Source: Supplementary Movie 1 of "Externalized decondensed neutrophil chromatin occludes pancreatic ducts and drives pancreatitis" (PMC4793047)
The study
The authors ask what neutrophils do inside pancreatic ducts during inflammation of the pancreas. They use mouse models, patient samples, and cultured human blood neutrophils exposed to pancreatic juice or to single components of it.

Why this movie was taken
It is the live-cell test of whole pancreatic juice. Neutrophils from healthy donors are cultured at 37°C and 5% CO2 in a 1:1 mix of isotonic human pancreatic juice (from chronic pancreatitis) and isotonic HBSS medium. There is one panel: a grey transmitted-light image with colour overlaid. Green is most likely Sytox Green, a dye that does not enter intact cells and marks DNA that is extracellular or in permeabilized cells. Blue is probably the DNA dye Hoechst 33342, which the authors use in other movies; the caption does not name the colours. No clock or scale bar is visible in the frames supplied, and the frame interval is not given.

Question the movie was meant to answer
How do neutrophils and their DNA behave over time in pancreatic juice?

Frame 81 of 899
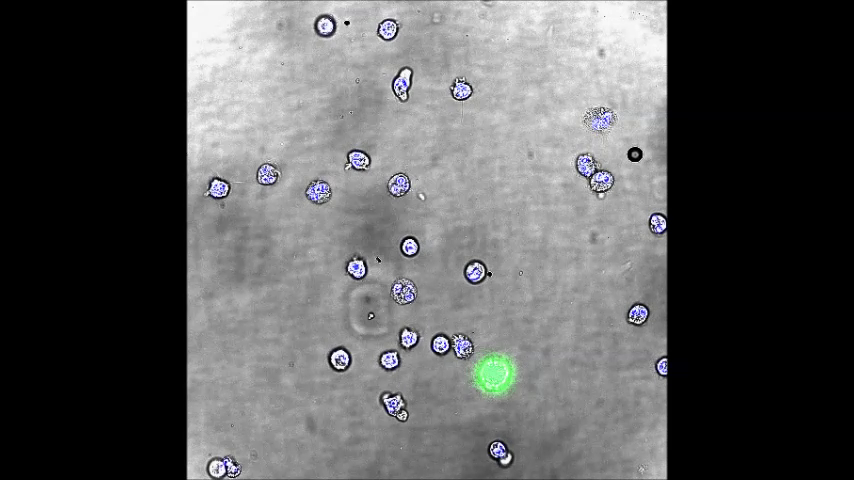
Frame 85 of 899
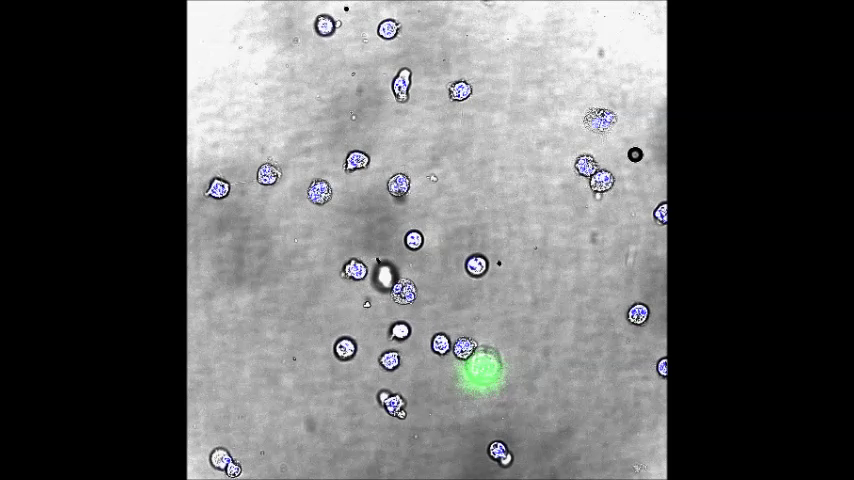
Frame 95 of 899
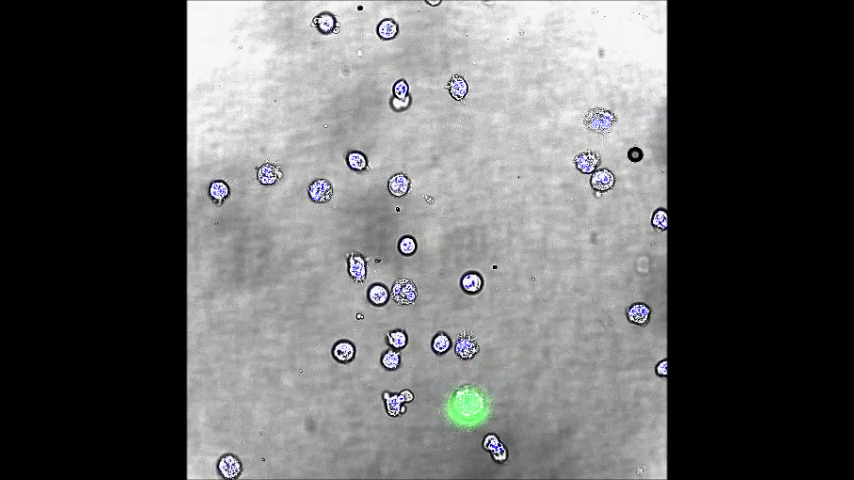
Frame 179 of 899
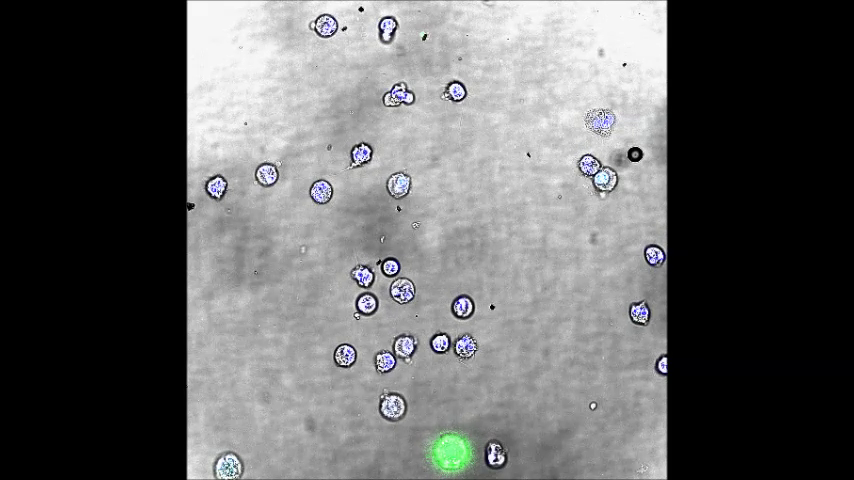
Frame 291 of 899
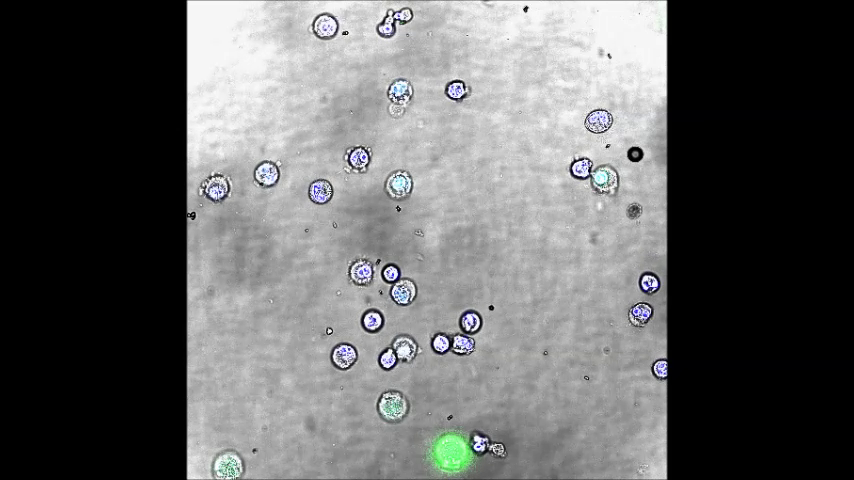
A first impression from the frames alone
Smooth, round neutrophils keep their membrane barrier far longer than spread or ruffled ones. Seen: the small smooth cell excludes Sytox Green to the end although it touches a leaky cell and a cell that expels DNA. The chain-end cell and the pair's upper member stay dye-negative while smooth and admit dye only after becoming broad and granular. The smooth right-edge cell is also still dye-negative when last in view. Cells present at frame 1 all leak. Inference: adhesion or spreading may prime membrane failure, or smooth cells are a less activated subset. Long contact with dying neighbours apparently does not spread death to the small cell. Adhesion is known to license some neutrophil responses, so this would tie pancreatic-juice death to surface engagement. One smooth cell burst near frame 309, so smoothness is not absolute protection.

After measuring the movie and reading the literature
Smooth neutrophils are not clearly protected from leaking
In pancreatic juice 3 of the 5 smoothest cells held their membranes unusually long, but the other 2 failed early, one survivor may not be a neutrophil, and across the whole field early smoothness did not track survival.

The claim that smooth cells are protected by not adhering needs surface, lineage and replicate-field tests that these movies cannot give. What can be tested is whether early smoothness predicts dye entry, and the answer is mixed and fragile.

Pancreatic juice kills neutrophils over about an hour: membranes admit Sytox Green, nuclei blur and some cells throw out DNA. All 22 tracked cells present at frame 1 leak, median frame 401. One small round cell lands near frame 80 and stays blue with an even dark rim to the end, between a leaking cell and a DNA cloud. The chain-end cell holds until 685 and the right-edge cell is blue when last seen. Two other listed cells do not serve: the late left cell is seen too briefly, and the upper cell of the pair is ruffled for some 400 frames and smooth only later, before leaking at 813.

Scoring smoothness by evenness of the dark rim, 3 of the 5 smoothest cells pass frame 600 against 1 of 20 others, and survival curves differ at p 0.047. That favours the reader. But the other 2 of 5 fail by 361, one by sudden disintegration at 309; rank correlation over the field is nil (rho -0.01); and p becomes 0.225 without the small cell and 0.16-0.60 when scored later. Larger early radius does go with earlier leak, but only p 0.22 once residents lost before frame 200 are removed. Cells broaden and lose their rim before and during leak, so smoothness is probably the look of a cell not yet dying. That is inference; cause is untested.

The small survivor may not be a neutrophil: about 0.6 of the volume of smooth peers, compact nucleus, no shape change, in preparations stated as above 90% pure. A shrunken neutrophil is equally unexcluded. One such cell cannot show that death does not spread by contact.

No other movie repeats the finding (0 of 4). In Movie 3 the crawling cells stay dye-negative and the dye-positive cells are round, by eye only; Movie 2 is ambiguous.

The paper shows this field as stills and reports chromatin release only. Adhesion dependence of NET release is known for LPS but not PMA, and rounding is a known step before rupture. Five smooth cells in one field leave a moderate effect possible, but do not establish one.

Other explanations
1. The small survivor is not a typical neutrophil (lymphocyte, or shrunken/apoptotic). For: outer ring radius 10.25 px vs 12.0-12.25 for smooth peers Q, V, CE (volume ratio about 0.6), compact nuclear patch, no shape change; purity stated only as above 90%. Against: A and D have similar radius while extruding blebs; Hoechst level ordinary; no marker. About 0.6 for this one cell.
2. Adhesion or spreading primes failure. For: larger early radius, earlier leak. Against: weakens to p 0.22 without cells already failing before 200; flat cells I and U last to 513 and 509; Movie 3 crawling cells survive. Adhesion not measured. About 0.15.
3. Less exposure of late arrivals. Against: correction moves p only 0.047 to 0.059; arrivals S, V, burst fail 180-304 frames after landing. About 0.15 as a contributor.
4. Less activated neutrophil subset. Untested (no CD16, CD62L, CD11b). About 0.15.
5. Death does not spread by contact: seen in 1 cell of doubtful type; no inference.
6. Display artefact hiding green: the same measure finds leak in the chain-end cell and all 22 residents.

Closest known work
Nearest: PMC6781793 (opened passages): LPS-induced NETosis rises with spreading area and does not occur on PLL-g-PEG, while PMA-induced needs no adhesion. Same idea; differs in stimulus, population rates and controlled surfaces. PMC6138659 (opened passages): PMA cells flatten, then round before rupture, and still rupture on passivated surfaces; roundness is a stage, not protection. PMC5145884 (opened passages): high bicarbonate/CO2 and alkaline pH promote NETs; nothing on shape or survivors in those passages. PMC11985419 and PMC10418979: abstract only. Left as new: nothing established; only an untested question whether shape matters in pancreatic juice.

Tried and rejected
Tests that the claim needs and that cannot be run here: passivated versus coated surface, adhesion imaging, lineage or annexin stain, a second juice field. Automatic tracking failed for the small, burst, chain-end, W, bottom-right and right-edge cells; replaced by hand-guided positions. A first measurement run returned nothing and was rewritten. Scatter of ring radius was too noisy for smoothness. Early radius as predictor weakens without early leakers. Arrival correction has little effect. A literature search on single-cell timing showed no matching title. Corrected from my first version: Movie 2 survivors were not tracked back, and the late-tail count and radius and rim-depth trends that favour the claim are now reported.

